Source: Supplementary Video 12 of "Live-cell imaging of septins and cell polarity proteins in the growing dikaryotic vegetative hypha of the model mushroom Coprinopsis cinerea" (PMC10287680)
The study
The authors tag septins, cell polarity proteins, F-actin and nuclear proteins with fluorescent proteins and film them in living, growing two-nucleus (dikaryotic) hyphae, which grow at the tip and form clamp cells when they divide.

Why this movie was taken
It follows one septin together with F-actin in the apical cell; stills of its clamp region are used in a figure. The dikaryon (Dik#20) carries EGFP-CcCdc10 (green, a septin) and Lifeact-mCherry (red, F-actin, expressed from the actin promoter). Tagged copies are inserted at random, so native CcCdc10 is also present. Four stacked panels show the same field: EGFP, mCherry, merge and bright field (BF). The hyphal tip is at the right in the first frame. The yellow arrowheads are not explained in the text. Widefield Zeiss Axio Observer, 30 °C. The clock runs from 0000 to 01:35, with no unit printed; hours:minutes is most likely. Scale bar 10 µm.

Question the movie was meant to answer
Where are septin CcCdc10 and F-actin in the apical cell over time, and how do their distributions compare?

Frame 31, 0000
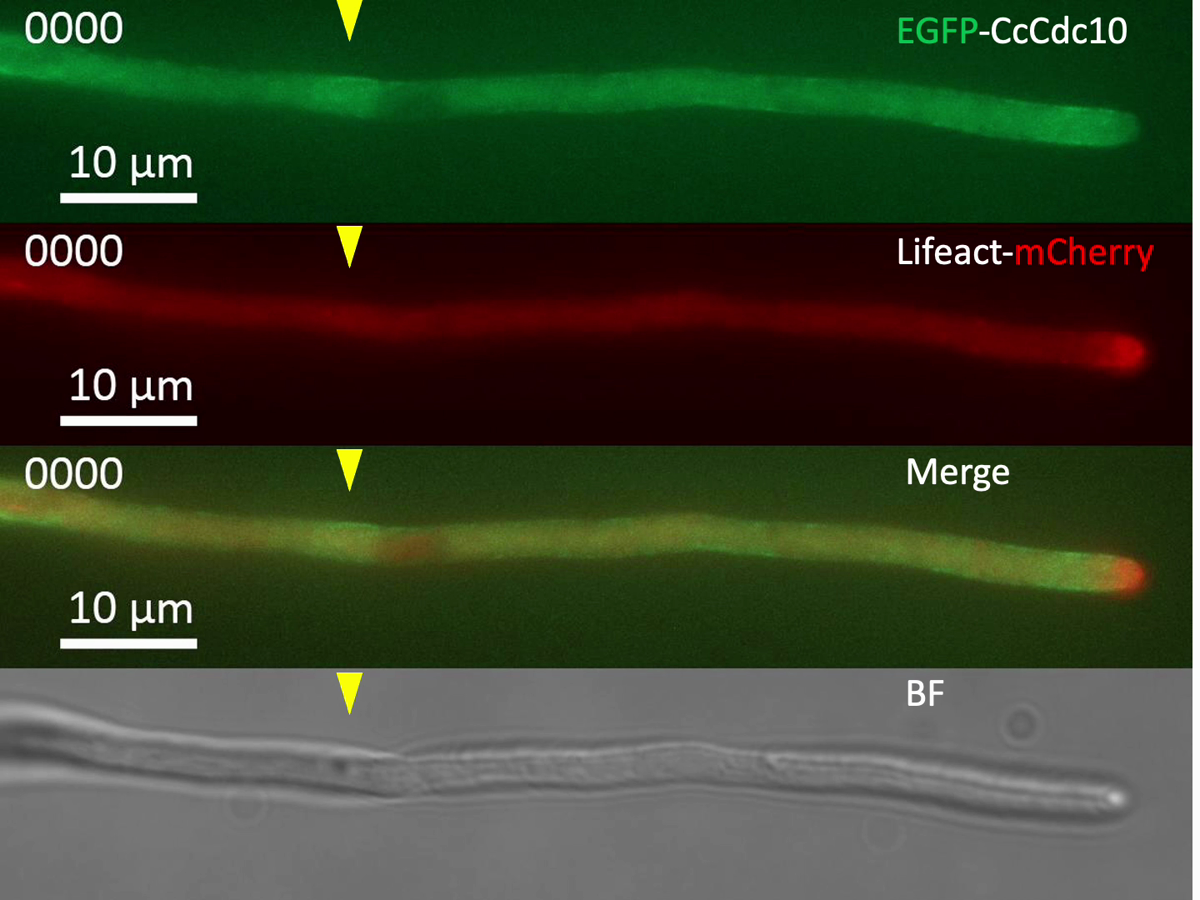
This is the apical cell of a dikaryotic *Coprinopsis* hypha, which holds two unfused parental nuclei in one cytoplasm. Such cells grow at the tip: vesicles carrying membrane and wall-building enzymes gather at the apex, and in filamentous fungi F-actin there helps organize their delivery and recycling. At division, the cell normally grows a backward-curving clamp, so that each daughter cell inherits both nuclear types; the arrowhead marks where that clamp will emerge. Septins such as Cdc10 assemble into filaments on the inner membrane, where they can act as scaffolds or boundaries. The movie asks whether CcCdc10 and F-actin share these sites or divide them up.

At this moment the cell looks polarized and undivided, with no clamp visible. Lifeact-mCherry is concentrated in the apical dome, while EGFP-CcCdc10 drops there and is modestly enriched in a collar about 3 to 7 µm behind the apex, above the level of the shank. The tip therefore has an actin cap with a septin collar next to it; in *Neurospora*, too, tagged CDC-10 forms a subapical collar that is weak at the apex (PMC3653863). Much of the diffuse signal in both channels is probably unassembled probe, blurred by widefield imaging.

Just tipward of the arrowhead, a short zone lacks EGFP-CcCdc10 but keeps Lifeact-mCherry. It is probably a nucleus, which the small Lifeact probe can enter; a vacuole should exclude both. No nuclear marker confirms this.

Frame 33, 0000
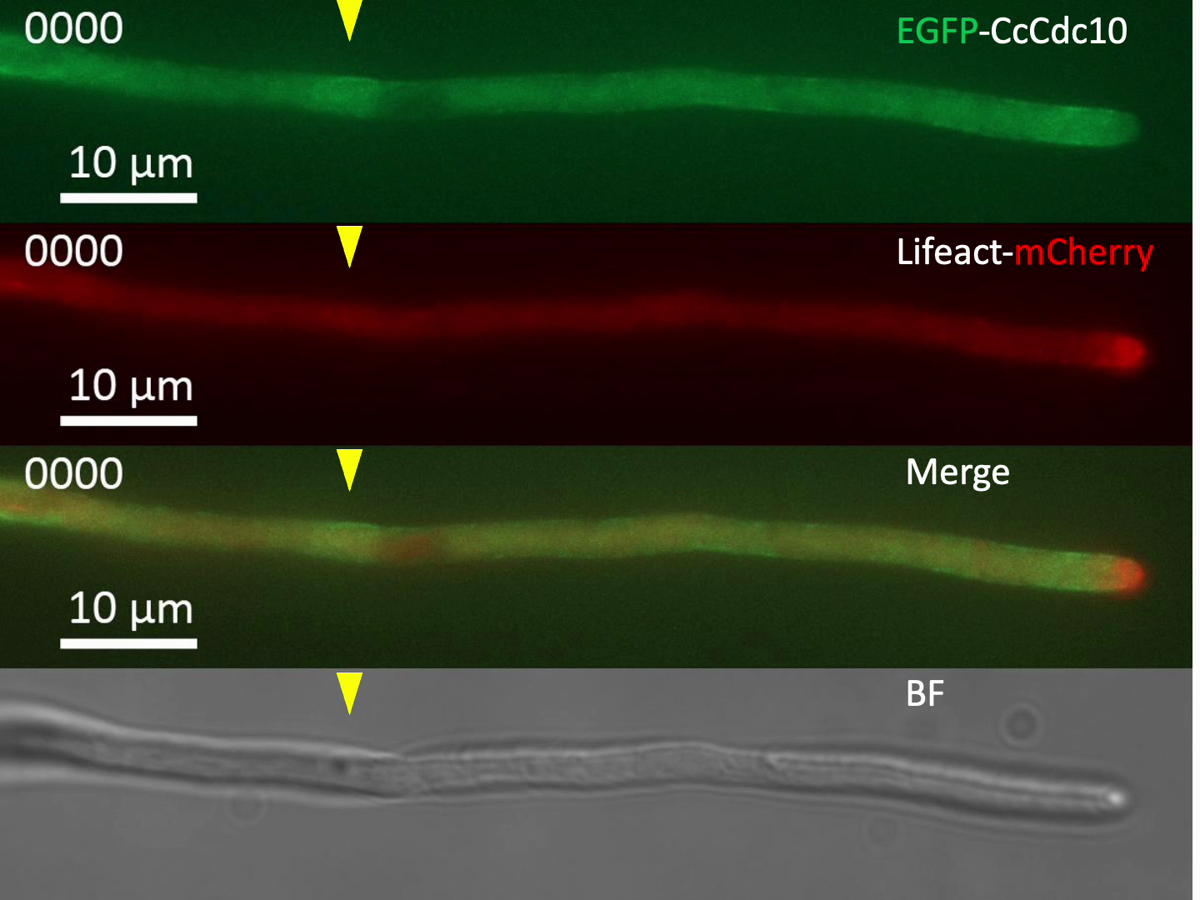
The system has not changed, because no biological time has passed: the clock still reads 0000 and the cell is held at the same moment. The Lifeact-mCherry cap at the apex, the EGFP-CcCdc10-rich shank behind it and the septin-poor zone near the arrowhead are all as before. This stillness therefore says nothing about whether the tip has paused or whether the actin cap and septin distribution are stable; that needs a later time point.

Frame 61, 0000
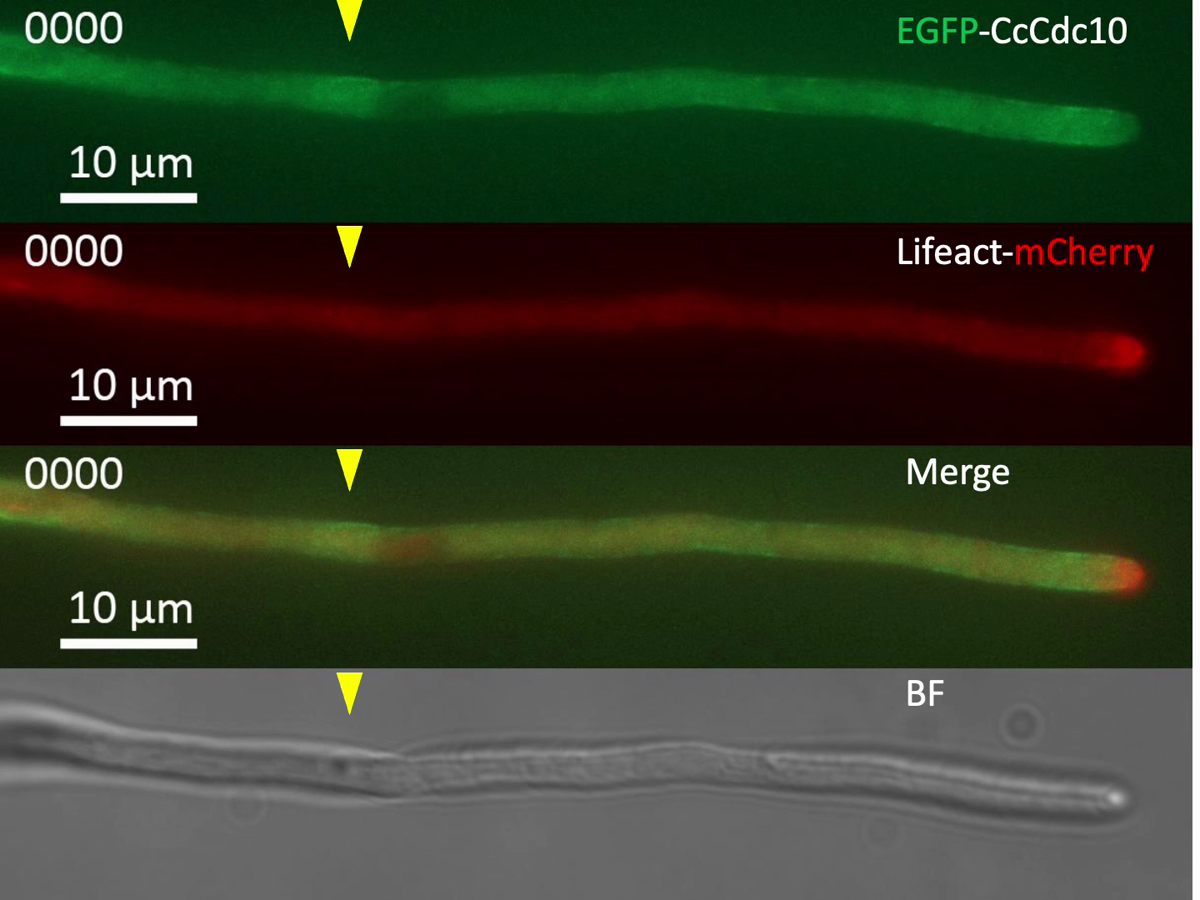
The cell has not moved on: the clock still reads 0000, and the tip, the Lifeact-mCherry cap, the EGFP-CcCdc10-rich shank behind it and the septin-poor zone beside the arrowhead are all where they were. This is the same instant held on screen, so it cannot tell us whether the apex is extending or whether the boundary between the actin cap and the septin-rich shank is stable.

The next time point can test two readings. If the tip is growing, the actin cap should travel forward with it and the septin-poor apex should be re-established at each new position. If the septin-poor zone is a nucleus, it should probably shift along the cell, as nuclei in growing hyphae usually do, or change when the nucleus divides.

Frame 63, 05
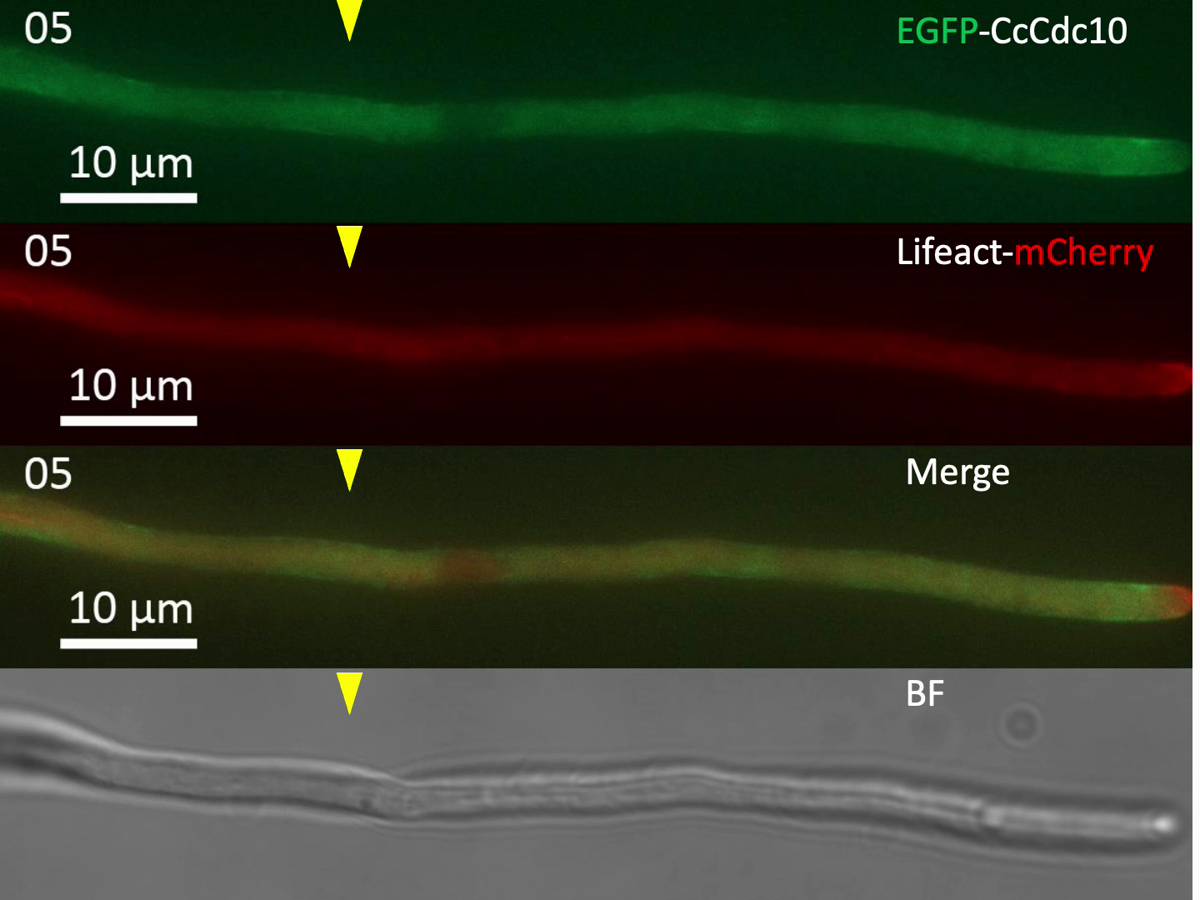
The hypha is growing at its tip, and its polarized layout moves forward with it. The apex has advanced about 3.5 µm in 5 minutes, or 0.7 µm per minute, while the bends in the older shank keep roughly their positions along the cell, so the new length was added at the front. The Lifeact-mCherry cap still occupies the apical dome, now at the field's edge. The EGFP-CcCdc10 collar has also moved forward by about 4 µm and still sits just behind the cap. Septin therefore appears to be continually rebuilt or carried along at a fixed distance from the growing surface, rather than being left behind as a mark on the shank.

The septin-poor zone has moved about 4 µm tipward, nearly keeping pace with the apex. That strengthens the nuclear reading: fungal nuclei commonly follow the tip, probably pulled along microtubules by motors, though cytoplasmic flow could also carry it. It remains a single zone, so I cannot tell whether it holds one nucleus or both. No clamp or septum has appeared.

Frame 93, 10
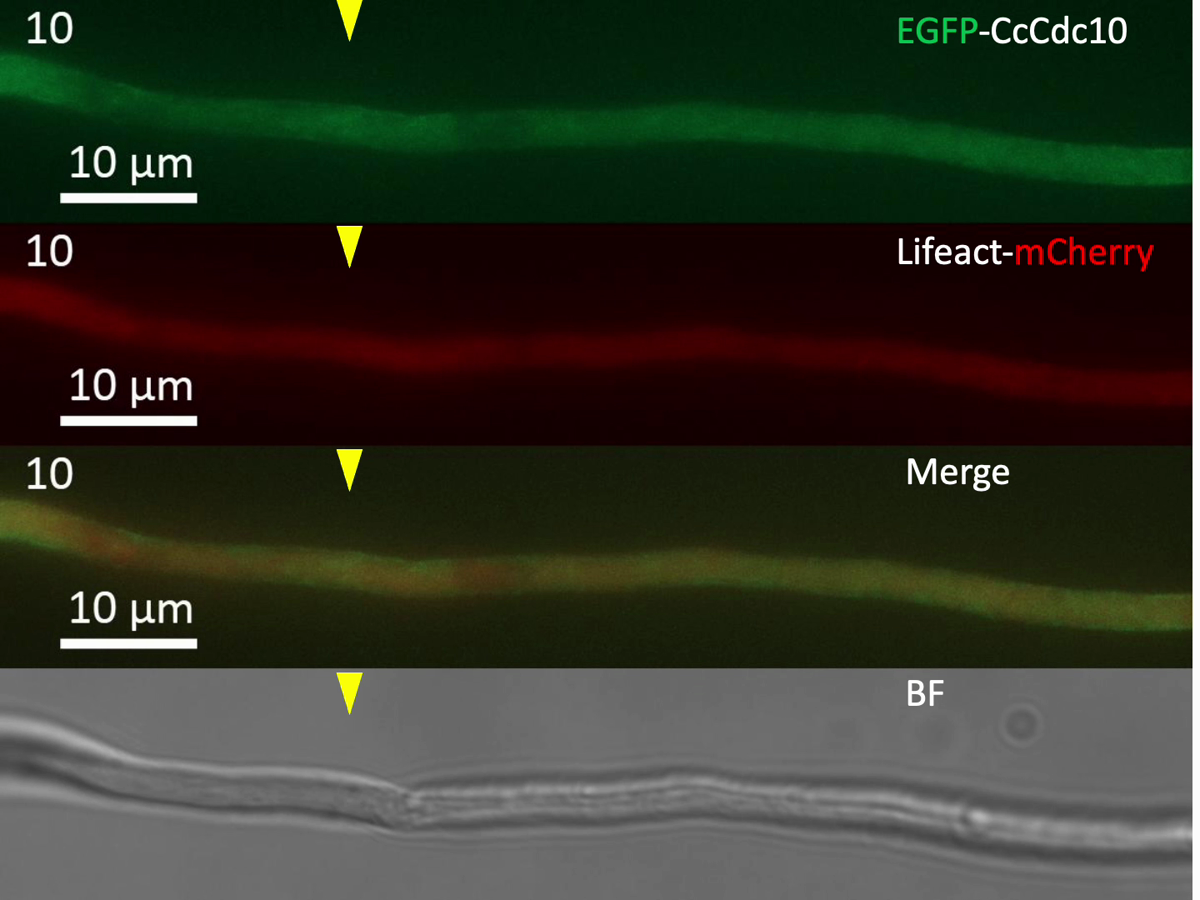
The hypha keeps extending: its apex, with the Lifeact-mCherry cap, has grown out of the field, so neither growth rate nor the actin–septin boundary can be followed there now. In the remaining shank, EGFP-CcCdc10 and Lifeact-mCherry are both largely diffuse, with no septin ring, actin ring or clamp bulge visible.

The presumed nucleus beyond the arrowhead has slowed, moving only about 1–2 µm tipward after 4–5 µm in the previous interval, and its septin-poor zone is less distinct. A second, fainter septin-poor, Lifeact-retaining zone now lies roughly 25–30 µm behind it. This is probably the partner nucleus, suggesting that the leading zone holds one nucleus rather than both, though no nuclear marker confirms it.

In dikaryons the two nuclei commonly come close together before dividing at the clamp site. The leader's slowing while a follower appears could be an early step toward that, but one interval cannot separate it from ordinary uneven nuclear movement.

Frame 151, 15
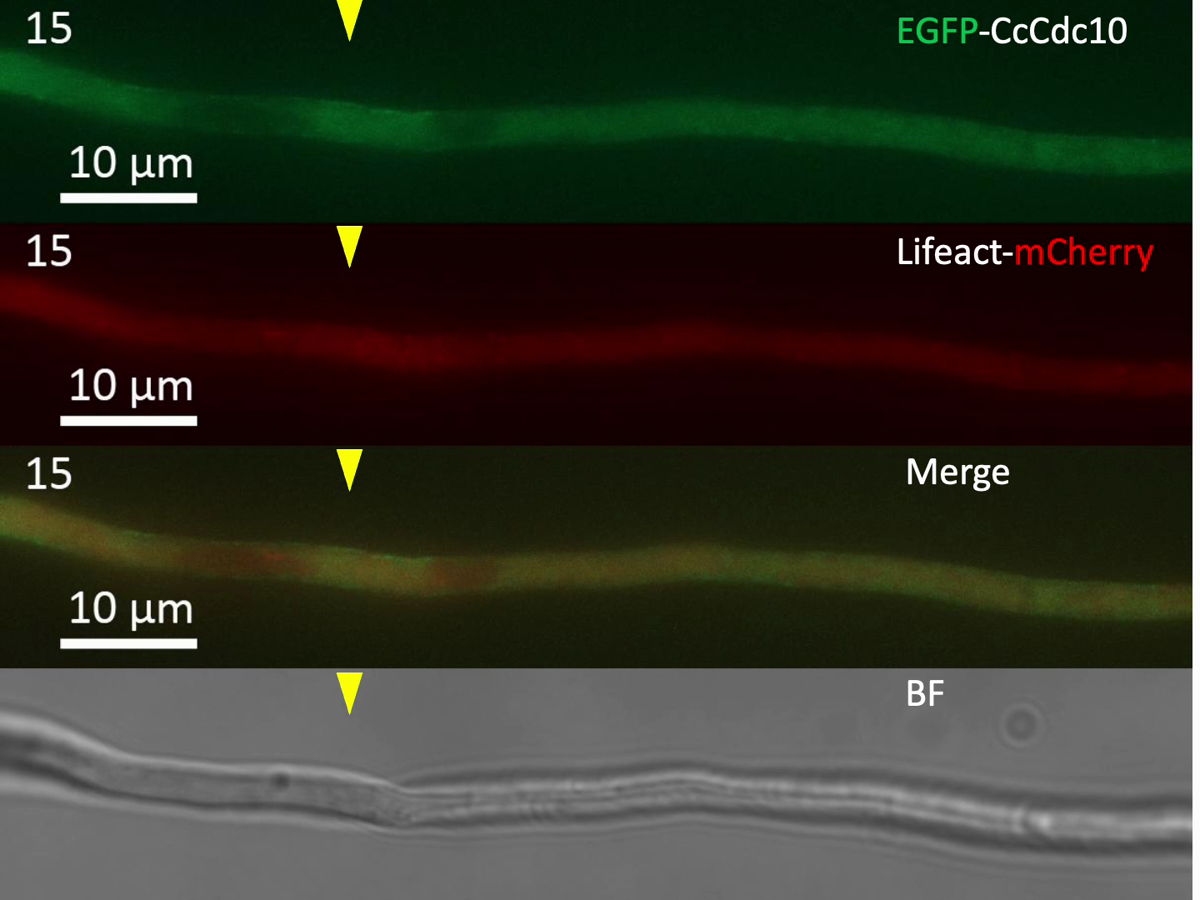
The trailing presumed nucleus is rapidly catching up with the leader. Its septin-poor, Lifeact-retaining zone advances about 9–10 µm to just behind the arrowhead, while the leading zone stops and slips back about 2 µm, so the gap falls from about 27 to 17 µm. Because neighbouring zones moved differently, bulk cytoplasmic flow is an unlikely sole cause; motors probably pull the follower along microtubules, which are unlabelled here. The follower's zone is stretched to about 9 µm, against about 5 µm for the leader, fitting a nucleus under tension. This strengthens the idea that the pair is gathering before division, and the clamp site marked by the arrowhead now lies between the two.

Both nuclei apparently still exclude EGFP-CcCdc10, suggesting intact nuclear envelopes. A small dark bright-field spot lies within the follower's zone, but a similar spot lay outside the septin-poor zone at 0000, so it is more likely a mobile organelle or granule than a nucleolus. Neither septin nor F-actin has formed a ring, and no clamp bulge is visible. The thin transverse line farther tipward lies at a moving bright-field boundary, so it is not good evidence of a septum.

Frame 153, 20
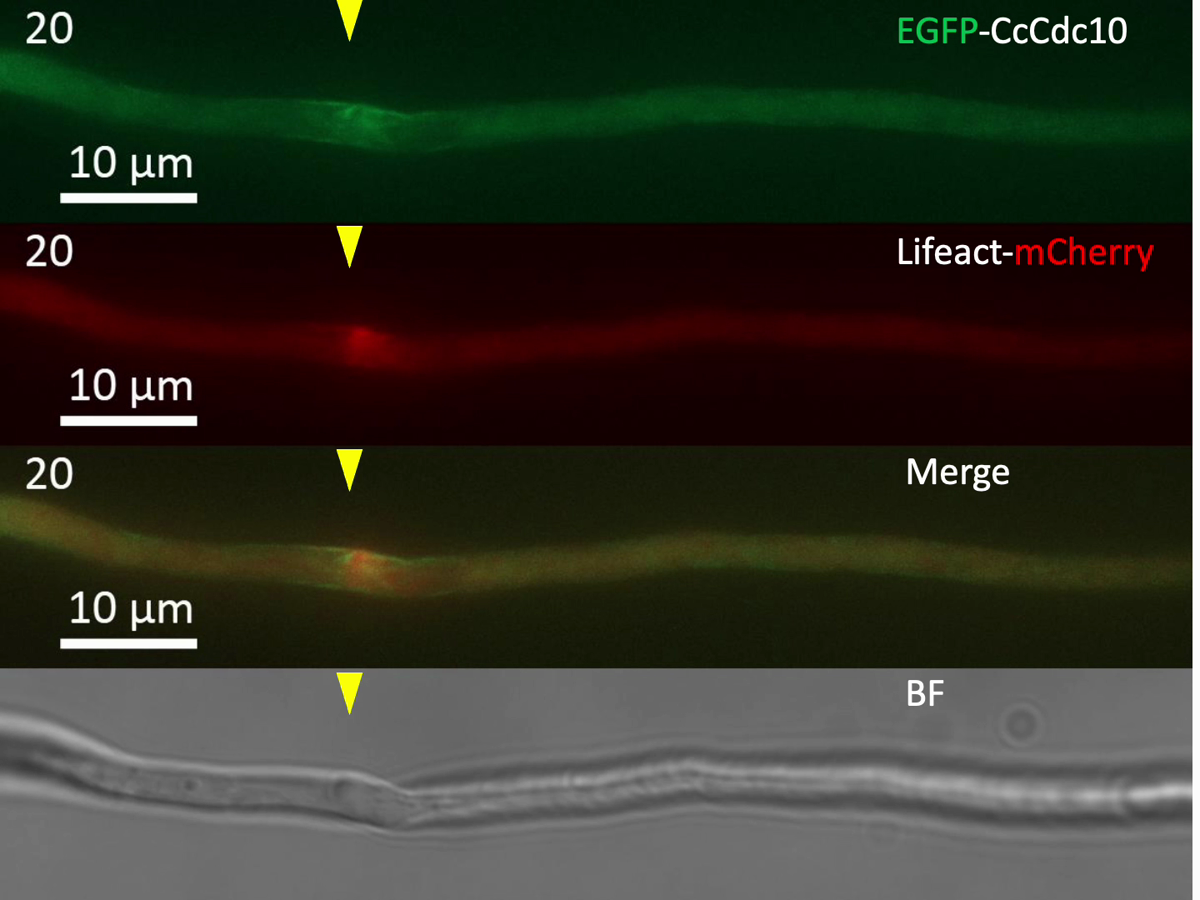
The cell has set up a second site of polarity along its shank, most likely where the clamp will emerge. Within one interval Lifeact-mCherry gathers into a roughly 3 µm patch against one side wall beside the arrowhead. EGFP-CcCdc10 forms bright oblique streaks there and thin cortical lines extending several micrometres both ways. The two overlap at the patch, but septin spreads farther along the cortex, so actin probably focuses wall delivery while septin assembles a scaffold around it. The one-sidedness favours clamp initiation over a septal ring; any bulge is still too slight to be certain.

The two presumed nuclei now flank this site. The leader's septin-poor zone has come back to about 4 to 8 µm tipward of the arrowhead, partly beneath the tipward septin lines, and the follower's lies about 3 to 9 µm behind it. The pair has therefore converged on the place where polarity is being set up, which fits a link between nuclear pairing and clamp placement, although which positions which cannot be read here. Both zones are shallower than before, perhaps because the new cortical septin above and below them adds blurred signal, so they still argue for closed nuclear envelopes.

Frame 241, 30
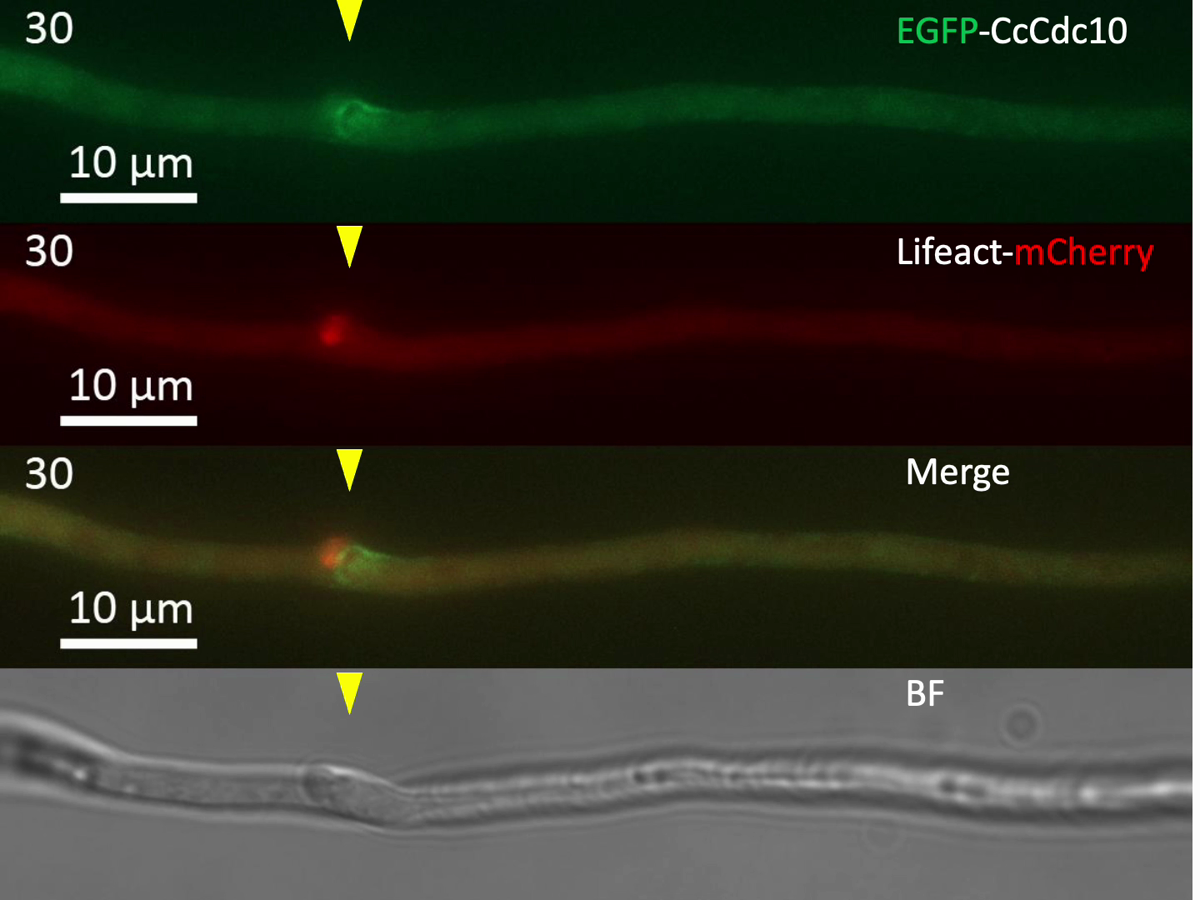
The cell is now growing a clamp: the side patch has become a small bulge curving back, away from the hyphal tip. Lifeact-mCherry first condenses into a compact spot still overlapping EGFP-CcCdc10 at clock 25. By 30 it caps the rear-facing end of the bulge, about 2 µm behind its position at 20, and the bright-field outline is rounded there. This confirms clamp initiation rather than a septal ring.

EGFP-CcCdc10 reorganizes as the bulge grows. Its oblique streaks gather by 25 into a bright spot and small arc, and by 30 into a wider arc or partial ring on the tipward side of the actin, toward the clamp's base. The long cortical lines persist at 25 and then largely fade. The clamp thus repeats the main apex's layout, with actin at the growing end and septin behind. Actin probably directs wall delivery while septin supports or bounds the curved neck; fading of the lines may mean that septin is recruited from them, or simply that they disassemble.

The septin-poor zones still flank the site at 25, within about 8 µm on either side, but by 30 neither stands out. The nuclei have probably entered mitosis, letting EGFP-CcCdc10 leak into them; in a histone-labelled dikaryon from the same study, tagged SUMO2 likewise leaves both paired nuclei abruptly as they divide at the clamp site. Chromosomes are unlabelled here, so mitosis itself is not seen. No septum is visible.

